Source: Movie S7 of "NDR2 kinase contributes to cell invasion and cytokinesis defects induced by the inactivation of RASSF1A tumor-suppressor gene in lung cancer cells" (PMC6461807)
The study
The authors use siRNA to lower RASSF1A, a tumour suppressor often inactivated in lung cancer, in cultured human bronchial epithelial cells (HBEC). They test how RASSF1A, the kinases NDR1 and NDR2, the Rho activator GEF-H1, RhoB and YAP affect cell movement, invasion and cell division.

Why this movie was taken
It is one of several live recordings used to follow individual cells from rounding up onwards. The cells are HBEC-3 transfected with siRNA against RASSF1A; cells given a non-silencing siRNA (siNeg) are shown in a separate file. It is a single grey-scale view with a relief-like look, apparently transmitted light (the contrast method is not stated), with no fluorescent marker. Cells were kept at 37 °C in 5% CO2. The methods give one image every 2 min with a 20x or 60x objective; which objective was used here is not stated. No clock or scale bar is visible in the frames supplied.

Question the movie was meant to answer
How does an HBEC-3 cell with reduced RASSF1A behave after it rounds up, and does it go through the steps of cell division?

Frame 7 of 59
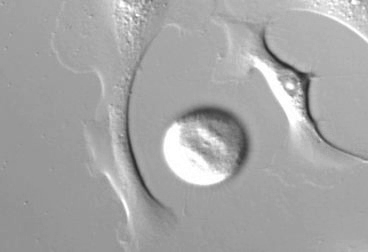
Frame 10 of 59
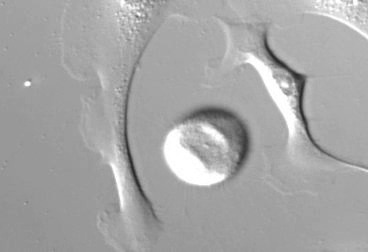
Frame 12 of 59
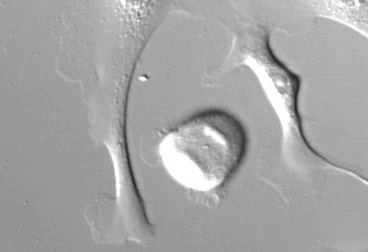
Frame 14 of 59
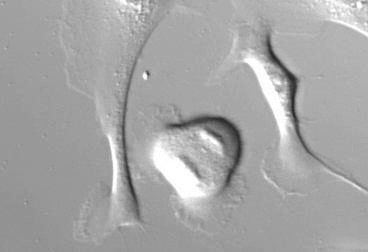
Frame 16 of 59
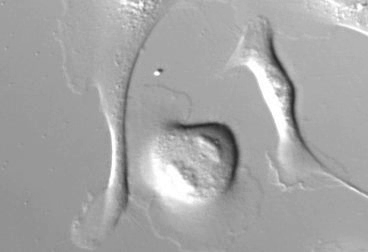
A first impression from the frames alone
Chromatid separation is uncoupled from cortical division: anaphase and mitotic exit proceed, but no furrow ingresses. Seen: the single plate becomes two parallel bars that part by about half the original cell diameter. The outline lengthens only slightly and shows shallow flank flattening, then the cell respreads as one body. Established: midzone-recruited Ect2 normally activates RhoA at the equator soon after anaphase onset, while poles relax. Inference: mitotic exit signals reach chromosomes and adhesions, but equatorial contraction is too weak, too late or overridden. The early failure differs from a deep furrow that later regresses, so RASSF1A-depleted cells may fail at more than one step. GEF-H1 misregulation is a candidate, not shown here. One unlabelled cell cannot give a cause.

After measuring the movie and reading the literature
Chromosomes part but the cell never pinches
In one human airway cell treated to lower RASSF1A, the chromosomes appear to move apart by about half a cell diameter, but no deep pinch forms and the cell flattens down as one body, a failure that the source paper already names, counts and illustrates with this movie.

What is missing comes first. This is one unlabelled cell. There is no DNA marker, optical section, contractile marker, rescue, or measure of RASSF1A in it, so the movie cannot show chromatids, two nuclei or a cause.

What is seen holds in 1 of 1 cell. A single plate splits at frame 5 and two parallel bars part to 35.5 px at frame 11, 40 px at frame 15 and 48.5 px at frame 18, in a cell 87 px long. The first reader's "half the diameter" is right. The cell lengthens by 7% in frames 4-11, and its equator narrows by at most 10% by frame 12. Thin lamellae then spread, and by frames 26-28 one flat body remains. Drift is small and no frame is duplicated; the one jump comes later.

Comparison cells furrow plainly: the siNeg cell of Movie S4 and a dividing siRASSF1A cell, which narrows by 21% and is then cleaved. Two measurements limit the contrast. By eye, the siNeg cell also has bars 0.45 of a cell length apart with only a slight dent, and forms its partition at about 0.57. The dividing cell's waist-to-pole ratio one frame before cleavage, 0.88, equals the lowest here. What sets this cell apart is therefore that it respreads undivided at 0.56, not that it lacked a furrow at half a diameter. None of the 4 other live movies repeats this course; the other failures keep their plate or start deeply furrowed.

"No furrow ingresses" stands as a description. Whether a weak furrow started and was overtaken by spreading stays open. The Ect2-RhoA account is untested here, and the paper finds unchanged intensities. GEF-H1 is better supported: silencing it raises binucleate cells from about 4.5% to 13% while interconnected cells stay near 2%, and adding it lowers binucleate cells. Yet those counts do not isolate this class, and the paper's example anaphase and later cells with low RASSF1A do furrow.

The finding is in the source paper. It cites this file for "cells never initiating cytokinesis" and counts 14 of 76 siRASSF1A cells against 0 of 70 siNeg cells. It also reports failure at several steps. Outside the paper, the nearest results are human cells lacking functional ECT2, most of which form no furrow, and Plk1 inhibition in anaphase. What is left as new is a one-cell measurement.

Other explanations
1. Furrow starts weakly and is overtaken by respreading (about 25%). For: 10% narrowing by frame 12, concave flanks in frames 13-16, flank lamellae from frames 12-13; the siNeg cell also dents late. Against: concavity may be membrane stretched between lamellae and a still-round pole. Needs a contractile marker.
2. Furrow hidden by viewing angle (about 4%). Against: bars part in the image plane, so both flanks are in profile; one body remains in frames 28-59. Optical sections unavailable.
3. Mitotic slippage without segregation: rejected for this cell, bars part to 48.5 px; it fits Movie S6.
4. Bars are not chromosomes (about 3%). Against: same sequence in siNeg. No DNA label.
5. Failure unrelated to RASSF1A in this cell (about 10%). Against: 0 of 70 siNeg cells fail this way.
6. Phototoxicity or transfection stress (under 10%). Against: about 97% of 70 siNeg cells divide in the same assay.

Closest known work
Nearest: PMC6461807 (source, opened): same cell, same named class, 14 counted. Left as new: only a one-cell measurement of bar spacing against waist width.
PMC5177604 (opened): most human cells lacking ECT2 or with defective alleles fail to form a furrow, while the few failing BRCT-mutant cells furrow and regress. Same outcome, different protein.
PMC2680336 (opened): Plk1 inhibited in anaphase or unable to reach the midzone blocks RhoA recruitment and furrow induction; tethered Plk1 gives furrows that regress. Same early-versus-late split, different cause.
PMC2680334 (opened, no matching passage; abstract): Plk1 directs Ect2 recruitment.
PMC6180646 (opened): RASSF1A and GEF-H1 in HBEC-3 nanotubes; no mitosis passage found.

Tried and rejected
Automatic outlines of S5 merged with neighbours and hand polygons were misplaced; both discarded for a region-limited mask, which still fails at frame 4. Texture maps to find two nuclei after frame 18 were inconclusive. The waist-to-pole ratio was dropped as a discriminator because the dividing S5 cell gives 0.88 at frame 3. Frame 41-42 jump lies outside the event. Searches found no closer open RASSF1A cytokinesis paper.

